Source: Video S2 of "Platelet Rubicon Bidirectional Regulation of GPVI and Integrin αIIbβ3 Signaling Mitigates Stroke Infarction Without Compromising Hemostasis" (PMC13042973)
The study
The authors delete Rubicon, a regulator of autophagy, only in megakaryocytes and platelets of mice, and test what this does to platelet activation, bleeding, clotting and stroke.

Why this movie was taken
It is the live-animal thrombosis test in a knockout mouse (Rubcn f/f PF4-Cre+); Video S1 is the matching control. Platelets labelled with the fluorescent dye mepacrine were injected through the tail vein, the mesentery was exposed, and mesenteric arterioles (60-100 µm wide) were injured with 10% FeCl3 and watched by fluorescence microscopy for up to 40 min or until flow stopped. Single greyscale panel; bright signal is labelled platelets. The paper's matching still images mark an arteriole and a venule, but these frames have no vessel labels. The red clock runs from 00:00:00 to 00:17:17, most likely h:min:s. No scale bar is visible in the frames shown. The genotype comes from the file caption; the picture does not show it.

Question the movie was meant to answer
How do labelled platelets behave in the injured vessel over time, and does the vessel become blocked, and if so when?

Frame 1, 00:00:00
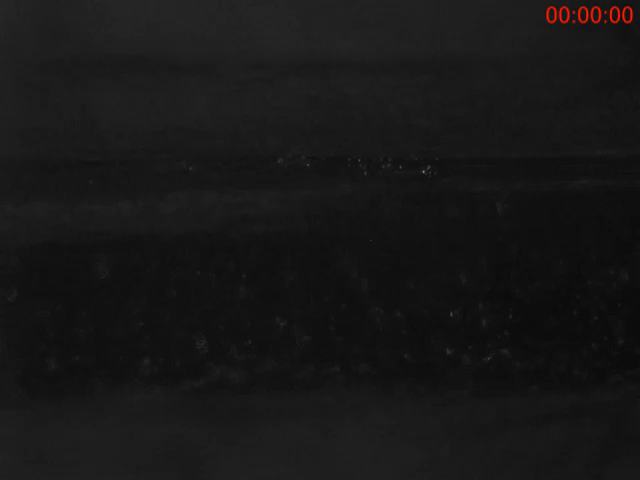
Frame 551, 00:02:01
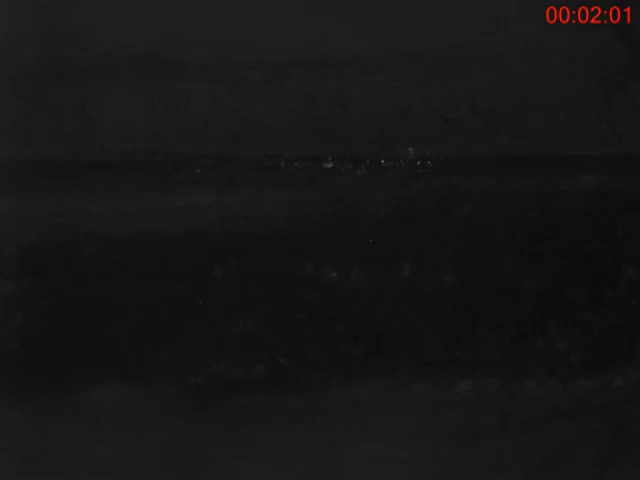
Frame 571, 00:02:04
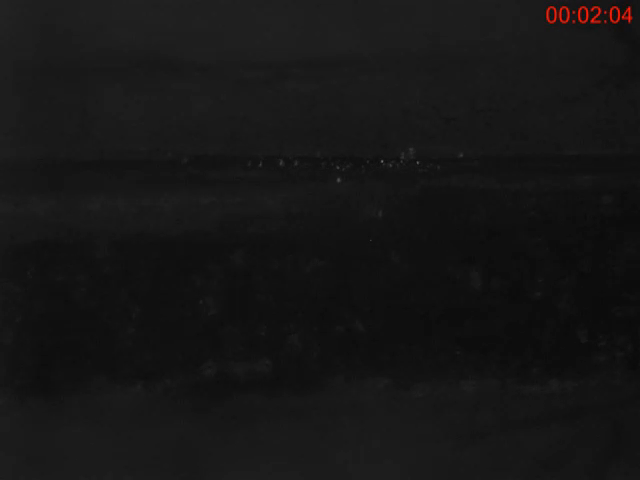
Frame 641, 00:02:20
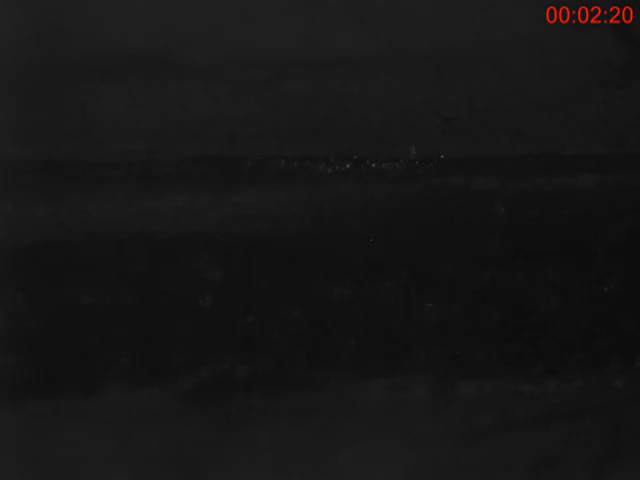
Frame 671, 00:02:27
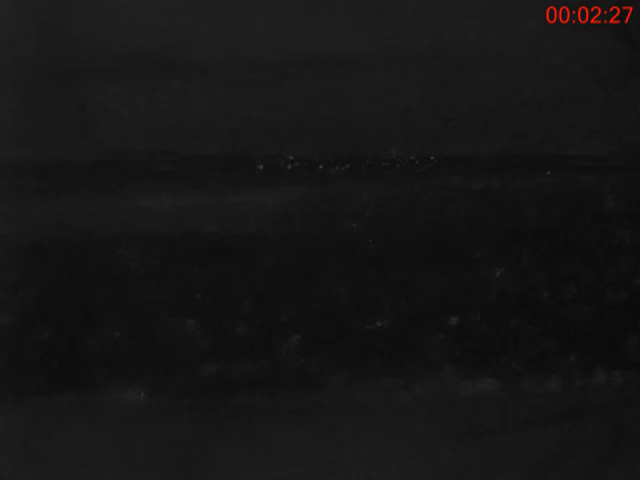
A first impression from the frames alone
The thrombus nucleates downstream of the densest early adhesion, not on it. Seen: up to about 02:04 many of the sharpest points sit toward the upstream end of the sticky stretch. The growing patch of 02:55-03:27 lies toward the downstream side of it. The upstream part stays a sparse row of single platelets until about 05:56, while the mass beside it grows. Notes 13-14 record uneven recruitment but not this ordering. Established: ADP and thromboxane released by adherent platelets are carried downstream by flow. Inference: upstream residents may prime platelets that then aggregate further along, so adhesion density and agonist concentration peak in different places. A locally deeper injury at the nucleus, or a small wall irregularity with low shear, would look the same.

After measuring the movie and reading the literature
Clot did not start where platelets crowded most
In one knockout mouse the clot began downstream of the stretch where single platelets first stuck most densely, but a spot chosen at random in the injured stretch would look the same about half the time, and the control mouse did not clearly repeat it.

When iron chloride injures an arteriole, single platelets stick to the wall before a thrombus appears. The first reader saw that in this Rubicon-knockout mouse the thrombus did not start where sticking was densest but further downstream, and proposed that early residents prime platelets for aggregation further along.

The test that matters came out against that proposal. The start site is not unusual: 40% (x=313) or 53% (x=284) of places in the same injured stretch held no more stuck platelets, and 39-51% lay at least as far downstream. With one vessel, an off-peak start is what chance would often give. The other necessary tests, more vessels, an injury marker and blockade of platelet agonists, cannot be run here.

The placement itself is partly confirmed. Flow is inferred to run right to left, since 33 creeping platelets move left and 6 right; free flow was not tracked. Over frames 1-737, density peaks at x=395 (bootstrap 353-428), while brightening begins at x~284 and then x~313, where density is 0.42-0.49 of the peak. The upstream stretch does remain a sparse row, filling some 800 frames later. But the contrast is clearest in the first third: arrivals around x=313 against upstream are 11 vs 24, then 8 vs 13 and 9 vs 11. Around x=284 there is no significant difference. The nucleus also lies at the middle of the early residents, not on their downstream side, and the downstream end is in poorer focus.

The only comparable movie, a control mouse, does not clearly repeat it: its main focus had 0.82 of peak density, with arrivals 71 vs 78. This is not a clean refutation, because its peak is also somewhat upstream overall and in the last third. A second control focus forms at the upstream end.

The main nuclei in 2 of 2 vessels sit near the middle of the early residents, which suggests the centre of the chemical injury. That is post hoc, fails for the third focus, and the control vessel runs off the frame; the knockout venule is inconsistent. I rank it second to no measurable coupling. The cause is untested.

The source text, Fig 2, graphical abstract and supplement say nothing on where thrombi start. The nearest paper opened shows upstream priming in flow cells. What remains is a description of one vessel, with no evidence of a transported signal and no basis for a genotype claim.

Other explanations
(1) The nucleus marks the centre (deepest part) of the FeCl3 injury. FOR: the main nuclei in 2 of 2 vessels are near the middle of the early residents, 0.02-0.22 of a half-length off in KO and 0.01 in WT; KO venule's largest rounded clump peaks at x~291 in one window. AGAINST: WT focus at 440 is at the edge, so 2 of 3 foci; WT is cut by the frame; being near the middle of the deposit is partly circular because deposits grow out from the nucleus; the WT deposit midpoint runs from 227 to 337 by window and level; KO venule peaks at x=14-65 in other windows. Injury depth is unseen. About 0.25.
(2) Downstream priming by agonist or contact from upstream residents (first reader). FOR: order fits inferred flow in KO; KO arrivals 28 vs 48; priming exists in flow cells. AGAINST: site not unusual against random ones; no clear repeat in WT, where a focus also forms at the upstream end; no agonist measured. About 0.12.
(3) Focus or detection bias makes the gradient. FOR: blurrier spots left of x~300. AGAINST: high-pass intensity also peaks upstream (x=424) and x=313 is in the sharp region. Likely contributes; about 0.1 as main cause.
(4) Flow direction wrong: under 0.05.

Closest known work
Nearest opened: PMC5409849 (by keyword): in flow cells, platelets touching an upstream agonist patch adhere more 45 mm downstream. Same: upstream contact, downstream outcome. Differs: in vitro, human blood, separate capture surface, no thrombus start site. What is left as new is only a description: in one FeCl3 arteriole the thrombus began off the early adhesion peak.
PMC4627739 (opened by keyword): arterial thrombus model with transport of adhering platelets along flow; does not map earlier single-platelet density.
PMC3788741 (opened by keyword): simulated arteriole with stagnation zones up- and downstream of an existing thrombus.
PMC8445961 (abstract only): venous puncture thrombi built from localised nucleated aggregates; focal nucleation, other vessel and injury.
PMC3806794 (abstract only): shear micro-gradients trigger aggregation.
Eight searches returned no map of early residence against nucleation in FeCl3 arterioles; the search covers titles and abstracts only.

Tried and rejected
All-pairs spot displacement gave only a slight left excess; replaced by linked tracks. Density-onset correlation: none in KO; WT negative in the early third only. Deposit midpoint as injury centre: partly circular, so replaced by early resident extent. KO venule as injury-centre marker: inconsistent. Bin contrast of a check: post hoc, replaced by windows centred on each nucleus. Phase correlation over rows 40-180 gave a false 23 px jump from the bright deposit; redone on tissue bands. First crop missed the vessel.

